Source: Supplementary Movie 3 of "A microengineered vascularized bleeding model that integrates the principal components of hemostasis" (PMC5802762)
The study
The authors line a microfluidic channel with cultured human endothelial cells, open a pneumatic valve in its wall to make a mechanical injury, perfuse human whole blood and film what happens at the opening, with and without drugs or blocking antibodies.

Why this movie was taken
It is the untreated control for a companion movie with the anti-platelet drug eptifibatide. Healthy-donor blood is perfused after injury. All platelets carry anti-CD41 (red); a 1-2% subpopulation is also stained with calcein (green) so that individual platelets can be followed. The endothelium is present but has no colour listed here. The vascular channel (150 µm wide by design) runs horizontally; the wound channel leads off it vertically towards an outlet. Single confocal view, 6 frames per min (about 10 s apart), with a printed clock in seconds reaching 1200. The file opens with a title card; white arrows added by the authors point to green-labelled platelets. No scale bar is visible in the frames supplied, and the shear rate and endothelial type are not stated for this movie.

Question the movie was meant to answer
What do individual labelled platelets do over time at the injury site, and do their positions change?

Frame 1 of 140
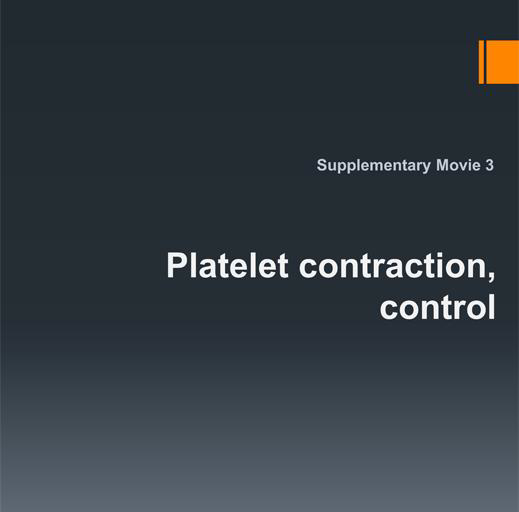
The system is a bleeding vessel rebuilt in miniature: cultured human endothelial cells line a channel, a valve tears an opening in its wall, and human whole blood can escape through that opening into a wound channel. Intact endothelium normally keeps platelets quiet. At a breach, as known from other work, von Willebrand factor and exposed matrix capture platelets from flow, and ADP, thromboxane and thrombin activate them. Activated integrin αIIbβ3 then binds fibrinogen and links neighbouring platelets, while tissue factor drives thrombin generation and fibrin formation. Actomyosin inside each platelet pulls through that same integrin on fibrin and on other platelets, which can compact and stiffen the plug.

Anti-CD41 recognises the αIIb subunit, so its signal reports where platelets accumulate, whether or not they are activated. The sparse calcein-loaded platelets act as tracers: if the plug contracts, they should move together or inward after attaching, although flow could also push or slide them. The eptifibatide companion, which blocks αIIbβ3, tests whether such movement needs that link.

No blood, platelets or wound are visible yet. The title card names "Platelet contraction, control", which gives the authors' interpretation and the untreated condition, but is not yet evidence that contraction occurs.

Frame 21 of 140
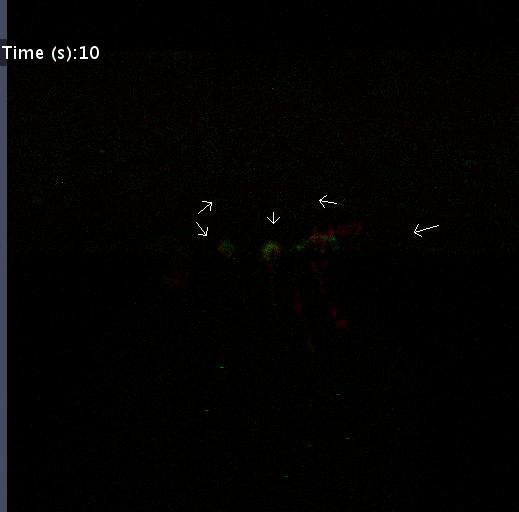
Platelets have begun to attach at the breach within the first 10 s of the printed clock, but they have not yet built a continuous plug. Anti-CD41 marks a thin patch along one side of the opening and a few broken strands reaching into the wound channel. This pattern fits first capture where blood turns out of the vessel, probably by von Willebrand factor and exposed matrix on the torn edge, with strands drawn out along the escaping flow. Neither ligand is labelled here.

Short calcein dashes in the wound channel are probably tracer platelets carried past during the scan, so blood likely still escapes. The two rounded bodies at the opening carry both signals but look large for single platelets; they could be small aggregates or leukocytes or damaged endothelial cells with bound platelets.

Most arrows point to places with no clear tracer yet, so contraction cannot be judged from this frame.

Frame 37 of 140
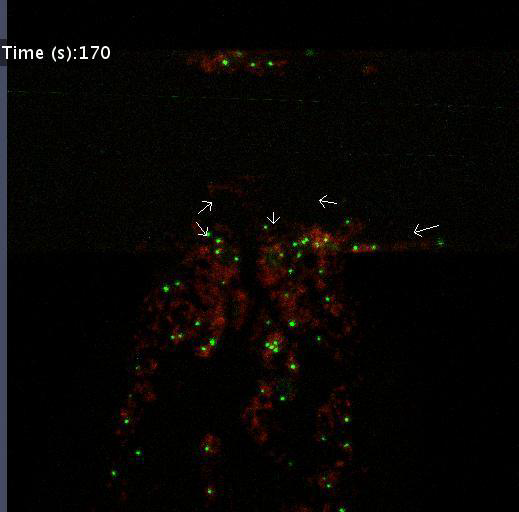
Platelets are now building the plug faster than flow removes them, narrowing the wound from both sides. CD41-positive platelets accumulated first on one lip of the opening, by 40 s, then both sides thickened, mostly after 90 s. By 170 s two porous masses flank a narrow lane, and strands trail down the wound channel. Growth on already captured platelets probably relies on ADP and thromboxane release and αIIbβ3-fibrinogen bridges. Calcein dashes still cross the wound channel, so blood is probably still escaping. The slant of the calcein streaks in the vessel suggests that the first lip is the downstream one, if lines were scanned in the usual order.

Attached platelets are already shifting. Two neighbouring tracers deep in the other mass draw together from about 11 to 6 µm, mostly after 80 s, which looks like local contraction. Tracers on the first lip move 2 to 6 µm into the wound, where platelet pulling and the push of escaping blood cannot be separated. A bright tracer in the other mass at 120 s is gone by 140 s, so some platelets or small aggregates still detach or shift.

Platelets also collect on the vessel wall opposite the wound, perhaps where endothelium was damaged or activated. The large rounded body on the first lip stays attached but moves about 5 µm deeper as platelets gather around it, which favours a cell.

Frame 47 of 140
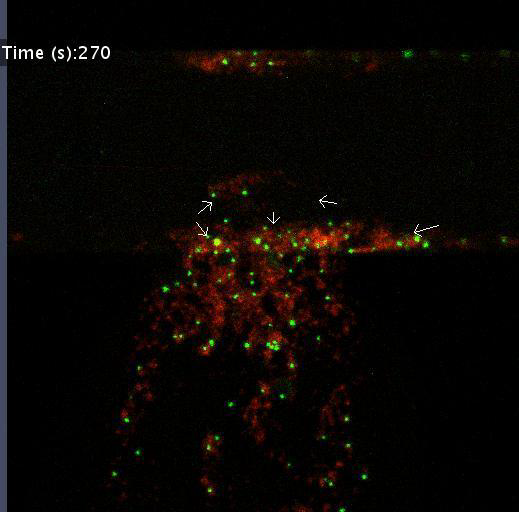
Platelets have now bridged the opening in this plane, turning two separate masses into one porous plug. The lane closes first deep inside the wound channel, around 190 to 200 s, and last at its vessel end, by about 240 s, leaving small gaps between. The last calcein dashes in the wound channel appear at 200 s. CD41 signal then brightens mostly on the vessel-facing surface and along the wall beside the first lip, where flowing blood, still marked by calcein streaks at 250 s, keeps delivering platelets. Thrombin and fibrin are probably helping, but neither is labelled.

Most deep tracers barely move, but platelets on the first lip sink by up to about 5 µm. Three tracers along the wall beside that lip drift toward the wound, the farthest by roughly 10 µm from 190 to 270 s (taking the channel as 150 µm), with nearer ones moving less. The authors describe such displacement as against vessel flow, and the streak slant agrees, so drag along the vessel should oppose it. This graded pull therefore favours contraction, although blood still entering the open lane could have helped at first. The CD41-positive arc in the lumen gains two tracers that stay put, so it is probably anchored out of plane.

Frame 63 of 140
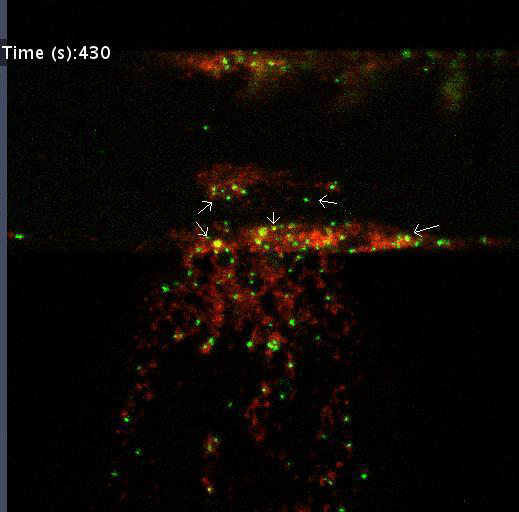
The plug now grows mainly from its blood-facing side. Since 270 s the wound channel has gained no obvious platelets and shows no calcein dashes, whereas streaks still cross the vessel at 320 to 380 s, so escape has probably slowed greatly, at least in this plane. New tracers join the vessel-facing layer, where CD41 signal also rises, and the luminal arc, which extends along the vessel by 430 s.

Tracers in the vessel-facing layer settle 1 to 3 µm toward the wound while deep tracers hold position, so the surface is being drawn or pressed onto a firm core. Tracers on the wall beside the first lip keep sliding toward the wound: the two farthest move about 15 µm, nearer ones about 7 µm. Because this runs against vessel flow, and the lane has closed, platelet contraction is the likelier cause. A tracer on the wound's upstream side moves about 5 µm the same way, away from the wound; this plug cannot be pulling it in, so a separate aggregate or shifting endothelium may carry it.

From about 350 s, blurred platelet masses project from the opposite wall, probably loose, swaying or partly out-of-focus aggregates. Accumulation is therefore not confined to the injury.

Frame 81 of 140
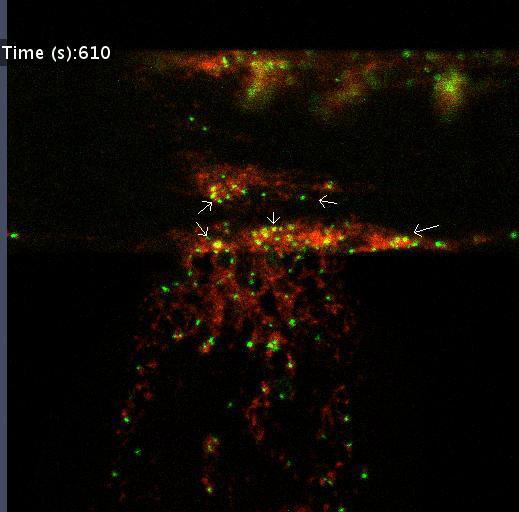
The plug is nearing its final size, and recruitment has shifted away from its surface. Between 430 and 610 s the vessel-facing layer gains only about 10% in CD41 signal and at most one or two tracers, while the luminal arc and the opposite wall each gain many. Tracers and strands in the wound channel stay essentially fixed, so the deep core is neither adding many platelets nor visibly compacting; fibrin probably helps hold it, but is unlabelled.

Tracers on the wall beside the first lip still creep toward the wound, but more slowly: about 6 µm for the farthest and 1 to 2 µm for nearer ones. The two tracers at the arc's thin end shift 2 to 3 µm toward its stationary dense end, and one beyond the wound moves about 3 µm away from it. All of these movements run upstream, so drag cannot explain them. Shortening toward anchored platelets fits the first two; the last needs another pull, perhaps from moving endothelium.

The arc also trails faint CD41 strands downstream. Platelet masses on the opposite wall enlarge and brighten. Calcein streaks cross the lumen at 440, 450 and 470 s but not afterwards, although continued accumulation shows that platelets still arrive.

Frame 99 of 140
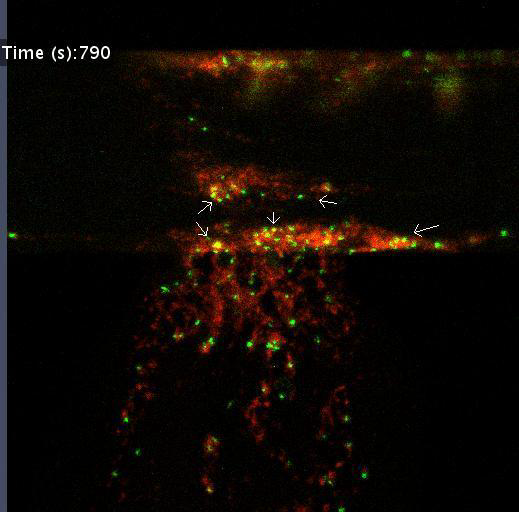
The plug has stopped growing visibly and is mechanically stable. Between 610 and 790 s the vessel-facing layer gains no clear tracers or thickness, its platelets settle by no more than about 1 µm, and tracers in the wound channel stay fixed. The luminal arc stops gaining tracers too. Growth could have stalled because platelet signals such as ADP and thrombin declined at the surface, or because fewer platelets are arriving. No clear calcein streaks cross the lumen, but sparse labelling and slow sampling cannot show that flow stopped.

On the wall beside the first lip, the outermost tracer still moves about 7 µm toward the wound and a nearer one about 3 µm. In the luminal arc, the thin end moves about 2 µm toward its nearly stationary dense end. These local gradients, directed against vessel flow, fit slow shortening by platelet pulling.

On the opposite wall, three blurred masses dim together by roughly 40% between 640 and 720 s, while nearby compact tracers remain. Their shared timing suggests a common shift in depth or flow more than separate detachments, though some platelets may have been lost.

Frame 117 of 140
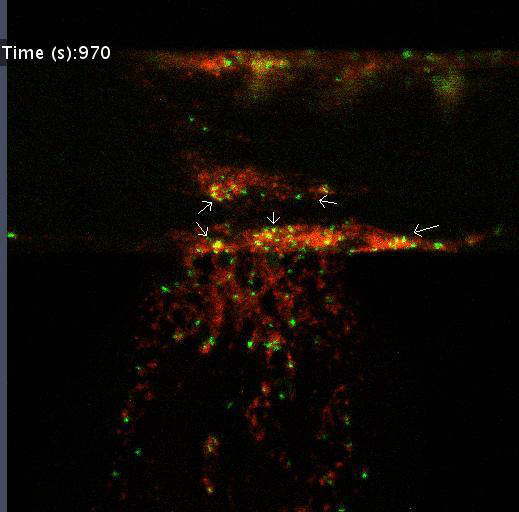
The plug is holding almost unchanged from 790 to 970 s, with no clear recruitment at its blood-facing surface and tracers nearly fixed in both that layer and the wound channel. Immobility does not mean that the platelets have stopped pulling. Their actomyosin could remain under tension against a stiff, anchored mesh, probably including fibrin, without shortening it, but these markers report position rather than force.

Movement persists mainly at the thin edges. On the wall beside the first lip, the outermost tracer creeps about 4 µm toward the wound, less than in the previous interval, while its nearer neighbour moves about 2 µm. The luminal arc's thin end shifts only 1 to 2 µm toward its stationary dense end. Both run against vessel flow, which fits weakly held platelets being drawn in as the mesh tightens; strands recoiling as flow weakened could add to it. The outermost tracer also dims, perhaps by leaving the focal plane or losing calcein. Platelets on the opposite wall remain in place, with no further clear loss.

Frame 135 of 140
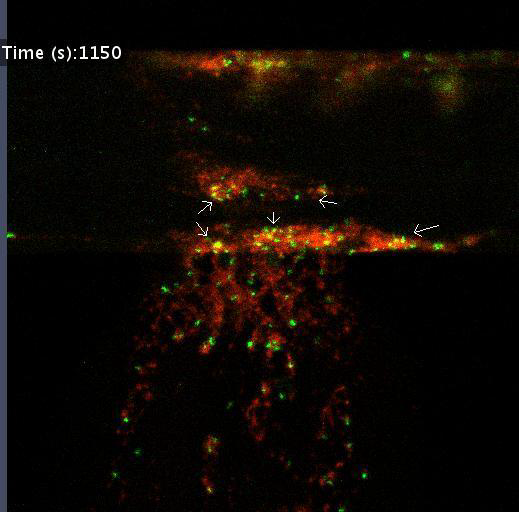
The plug has settled into a near-static state: from 970 to 1150 s it recruits no clear new platelets, and tracers in the wound channel and vessel-facing layer keep their positions to within about 1 µm. Even the thin edges have almost stopped. Beside the first lip the outermost tracer creeps about 2 to 3 µm toward the wound before fading beyond detection at about 1100 s, the remaining outer tracers stay within about 1 µm, and the luminal arc's thin end shifts only 1 to 2 µm toward its dense end.

This slowing would fit a platelet-fibrin mesh that has become too stiff to shorten further, or platelets whose pulling is spent; tracer positions cannot separate the two. Either way, most of the visible movement came earlier: first as platelets at the opening settled into the wound, then at the loosely held margins. The margins moved against vessel flow, which favours contraction over drag. Some calcein spots on the opposite wall also dim, perhaps through bleaching, dye loss or focus rather than detachment.

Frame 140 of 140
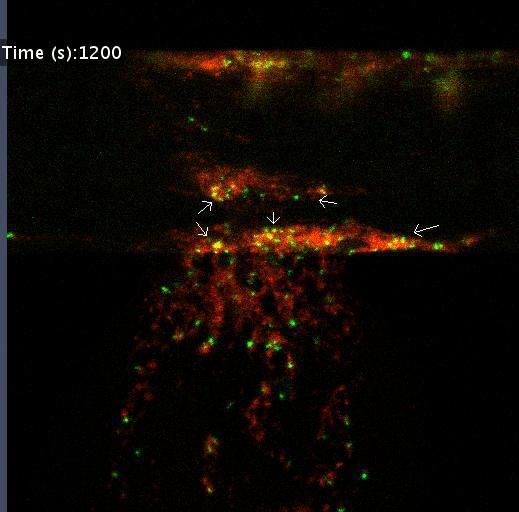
The plug stays mechanically settled to the end of the movie: from 1150 to 1200 s, tracer platelets in the wound channel, vessel-facing layer, luminal arc and margin beside the first lip all keep their positions, with no clear recruitment or loss. Small brightness changes are no larger than flicker between frames.

Over the whole movie, platelets captured early at the opening settled several micrometres into the wound and became fixed by about 240 s, deeper ones moved little, and those at the thin margins crept upstream for minutes before stopping. Platelet actomyosin pulling through αIIbβ3 on a mesh anchored at its core could produce this pattern. Vessel drag would push the margins the other way, although blood pressure may have helped press platelets into the open wound early on. Eptifibatide tests dependence on αIIbβ3, but it also blocks aggregation; inhibiting myosin would test contraction more directly.

The absence of visible calcein dashes suggests reduced escape, but the CD41-positive mesh still has gaps and leakage was not measured here.

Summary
Torn endothelium captures platelets, and activated αIIbβ3 links them into a plug. Their actomyosin can then pull on this mesh, probably together with unlabelled fibrin. Platelets attached at the breach within the first 10 s of the printed clock. By 170 s they formed two porous masses flanking an open lane, and by about 240 s they bridged it in this plane; the last calcein dashes in the wound channel appeared at 200 s. Recruitment then shifted to the blood-facing surface, which built up mostly by 430 s, and afterwards to a luminal arc and the opposite wall until about 610 s. This suggests that bridging cut platelet supply to the wound channel, though leakage was not measured. Blurred masses on the opposite wall dimmed together around 640 to 720 s. Platelets at the opening settled into the wound before it was bridged, whereas those at the thin margins crept upstream for minutes, slowed, and almost stopped after 970 s. The plug stayed stable to 1200 s, consistent with a stiffened mesh or platelets whose pulling was spent.

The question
Yes, with limits. Individual platelets attach, mostly stay attached, and shift position in specific places. Early tracers at the opening moved about 5 to 8 µm into the wound, mostly by 240 s, and one deep pair closed from about 11 to 4 µm. Tracers in the wound channel then kept their positions. On the wall beside the first (downstream) lip, tracers moved toward the wound by roughly 10 to 30 µm in all, fastest from 190 to 430 s, and the luminal arc's thin end moved 6 to 7 µm toward its dense end between 430 and 1200 s. The authors describe this displacement as against vessel flow, and the streak slant agrees, so downstream drag cannot cause it. In the eptifibatide companion, after allowing for a small whole-field drift, no tracked platelet moved upstream or into the wound by more than about 2 µm, though fewer tracers lay beside its wound. Contraction is therefore the best explanation here. It is not proved: force was not measured, blood pressure could push platelets into the open wound, and one tracer upstream of the wound moved about 10 µm away from it, perhaps on moving endothelium.

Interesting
First, the blood-facing layer becomes dense in CD41 while the wound-channel mesh stays porous, with rounded gaps up to roughly 15 µm across. At least one gap on each lip probably holds a rounded, faintly calcein-positive body seen at the start; in the authors' bright-field control, red cells sit among wound platelets. I am confident of the gaps, less so of their contents. Labelling red cells, CD45 and fibrin, with a perfused dextran to reveal leakage, would help.

Second, motion moves outward with time: platelets at the opening settle first, then only loose margins creep. An anchored core may bear tension without shortening. In other work, blebbistatin abolishes clot contraction (PMC10877441), and clot retraction is severely impaired when αIIbβ3 is defective (PMC10525596). Blebbistatin, reversed or stopped flow, and traction-sensitive substrates would test it here, including whether recoil under falling flow contributes.

Third, platelets accumulate on the opposite wall and in a luminal arc. In the authors' labelled-endothelium control, a patch of endothelium beside the opening is missing and carries platelets, so the arc may mark a torn endothelial edge out of plane; the opposite wall may be damaged or activated. The accumulation is clear, its cause a guess. Uninjured control channels, z-stacks and staining for von Willebrand factor and VE-cadherin would help.

